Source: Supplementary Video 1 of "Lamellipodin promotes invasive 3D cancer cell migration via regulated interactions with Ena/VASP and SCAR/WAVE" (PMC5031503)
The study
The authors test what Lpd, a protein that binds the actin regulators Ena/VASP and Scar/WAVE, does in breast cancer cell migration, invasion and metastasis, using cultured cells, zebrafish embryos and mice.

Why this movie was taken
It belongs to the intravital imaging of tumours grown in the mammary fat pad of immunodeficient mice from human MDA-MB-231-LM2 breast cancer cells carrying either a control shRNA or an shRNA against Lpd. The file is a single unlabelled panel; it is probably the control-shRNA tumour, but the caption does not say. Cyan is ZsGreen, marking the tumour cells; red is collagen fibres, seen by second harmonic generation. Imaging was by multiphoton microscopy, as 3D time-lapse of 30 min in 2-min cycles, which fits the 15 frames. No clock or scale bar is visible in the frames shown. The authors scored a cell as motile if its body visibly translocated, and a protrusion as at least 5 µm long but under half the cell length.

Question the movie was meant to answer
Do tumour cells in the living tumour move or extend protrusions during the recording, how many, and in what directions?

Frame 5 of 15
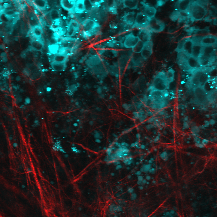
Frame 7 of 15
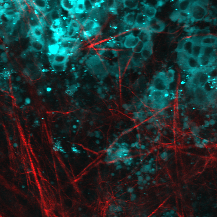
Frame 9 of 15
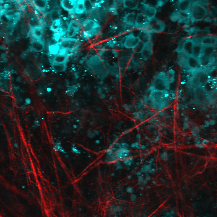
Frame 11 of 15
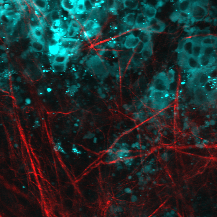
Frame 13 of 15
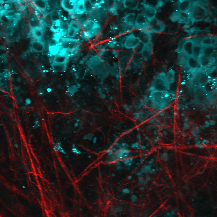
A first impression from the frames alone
A dim, non-nucleated ZsGreen patch puts out a lobe, its signal passes into the lobe, and its centre relocates. Seen: from about frame 6 a faint lobe appears on the side facing the granular clusters. By frame 9 the original site has faded while the lobe has brightened, and by frames 11-12 one angular patch lies at the new place with the old site nearly empty. Nearby clusters and fibres hardly move sideways, so whole-field lateral drift does not explain it. Known: cells with a protrude-and-fill cycle move this way, and macrophages can carry engulfed fluorescent protein. Inference: this is the best candidate for a protrusion or motile body, yet it is dim and has no nucleus. It could be a tumour-cell edge, an anucleate motile cytoplast or a labelled phagocyte. Two bodies swapping places in depth would mimic it.

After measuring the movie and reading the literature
Paper's example moving tumour cell, seen closely
One faint green body in one film of a living mouse breast tumour grows a side lobe and ends about one body-width away, but it is the very body the authors outlined as their example of a moving tumour cell, and this film cannot prove what kind of cell it is or fully rule out a change of focus.

The test that would decide the matter, following the body through the original z-stack, cannot be run on this file. Within the displayed plane the observation holds, for one body in one movie. In sparse stroma a dim ZsGreen patch sends a thin process to the left at about frame 5. It swells into a lobe, the original site empties, and by frames 11-12 one angular patch sits at the new place. After drift correction the shift is 9 px whichever threshold is used, about 9 µm by the published scale bar. Shared lateral drift is small and, sideways, runs the other way.

Change of focus is the serious rival. Collagen fibres come and go, 10 of 25 early stromal blobs disappear and 5 late ones are new. Collagen change jumps at frames 5-6, when the lobe brightens, and at frames 10-11, when the brighter companion turns rod-like. The patch's total signal falls 14% after frame 9, against 7% for the field, and a partial cleft divides lobe from body in frames 7-9. Old and new sites trade signal at r = -0.97, but a few other pairs in the field do as well. In favour of one moving body, process and bridge come before the lobe, and the main displacement, frames 8-10, falls in the quietest steps for collagen. All 5 of 18,048 box pairs that empty and fill in this way lie on the patch, none of 18,048 in the second intravital movie; but the search recovers only 25 of 40 planted movers in this stroma and far fewer in dense tumour. I put real relocation at about 75%.

Its identity is untested. It is roughly as wide as a tumour nucleus and shows none. A tumour cell cut near its edge would look like this; so might a macrophage holding swallowed ZsGreen, known from another tumour model. A cytoplast has no positive support.

The paper already shows the event. Figure 2f is a crop of this recording, and its outlined 'motile Ctrl-shRNA-expressing tumor cell' is this patch, new lobe included at 10 min. The supplement text describes no other intravital panel. Movement of this kind is known in MDA-MB-231 tumours in living mice.

So the event is real in the pixels, already printed, and ordinary as movement. What remains is a caution about one example: it rests on ZsGreen alone, in a small body, while focus was changing. The paper's counts were not tested here.

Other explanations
1. Two bodies exchanged by focus change (about 0.25). For: demonstrable depth change with jumps at frames 5-6 and 10-11, cleft, different brightness, signal not strictly conserved. Against: starting process and bridge, timing of the main shift in quiet steps, continued reshaping after frame 11. Not excluded.
2. Lateral drift: rejected; about 1.5 px, and in x opposite to the patch.
3. Host phagocyte with engulfed ZsGreen (identity, about 0.3). For: about 6-9 px across, near the size of tumour nuclear holes here (median 6.3 px, some 8-11; hole finder unreliable), smaller than whole cells (about 20 px by eye), no visible nucleus, a brighter ZsGreen companion beside it; ZsGreen enters tumour macrophages in B16 tumours. Against: no marker; a tumour cell cut near its edge looks the same.
4. Anucleate cytoplast (at most 0.05): rests only on a missing nucleus in one section.
5. Bleaching: cannot produce the new-site gain.
The companion's shape change is itself suspect: it tracks stromal change (rho 0.54, p 0.045, uncorrected for six tests) and its rod form appears at a focus jump.

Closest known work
Nearest: PMC5031503 (source, opened): same movie, same body, same protrusion and displacement, called a motile tumour cell. What is left here: frame-by-frame measurements and the focus caveat.
PMC4227649 (opened in passages): MDA-MB-231-Dendra2 tumours, 30-min intravital recordings; fast cells (22-250 µm/h) extend the front, move the centre and contract the rear; slow cells 2-15 µm/h with small protrusions. Same kind of movement; about 20 µm/h here on a rough scale.
PMC9384993 (opened in passages): ZsGreen from B16-F10 tumours found in tumour macrophages and cDC2 by flow cytometry; another tumour, no motility.
PMC6555099 (opened in passages): review; monocytes engulf tumour material in lung capillaries.
PMC13419584 (search result only): motile anuclear neutrophil cytoplasts in lung.
PMC1159039, PMC6551637 (search results only): intravital methods and screen.

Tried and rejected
Lateral drift and repeated frames. My earlier statement that the patch total does not follow the field's dimming was wrong: it falls more than the field. Anticorrelation alone as proof of transfer: not unique. Absence elsewhere as strong evidence: planted movers were often missed. The a check search uses a faster background estimate and gives 4 rather than 5 on-patch pairs at the same cut-off. Nuclear-hole sizing missed visible nuclei and included a tissue gap. Half-maximum centroid jumps between lobes in frames 7-8, so the threshold centroid was used. One script returned nothing and was rerun in parts. No retrieved title or opening reported ZsGreen-loaded phagocytes mistaken for tumour cells in vivo, and the searches for tumour cytoplast papers found none.

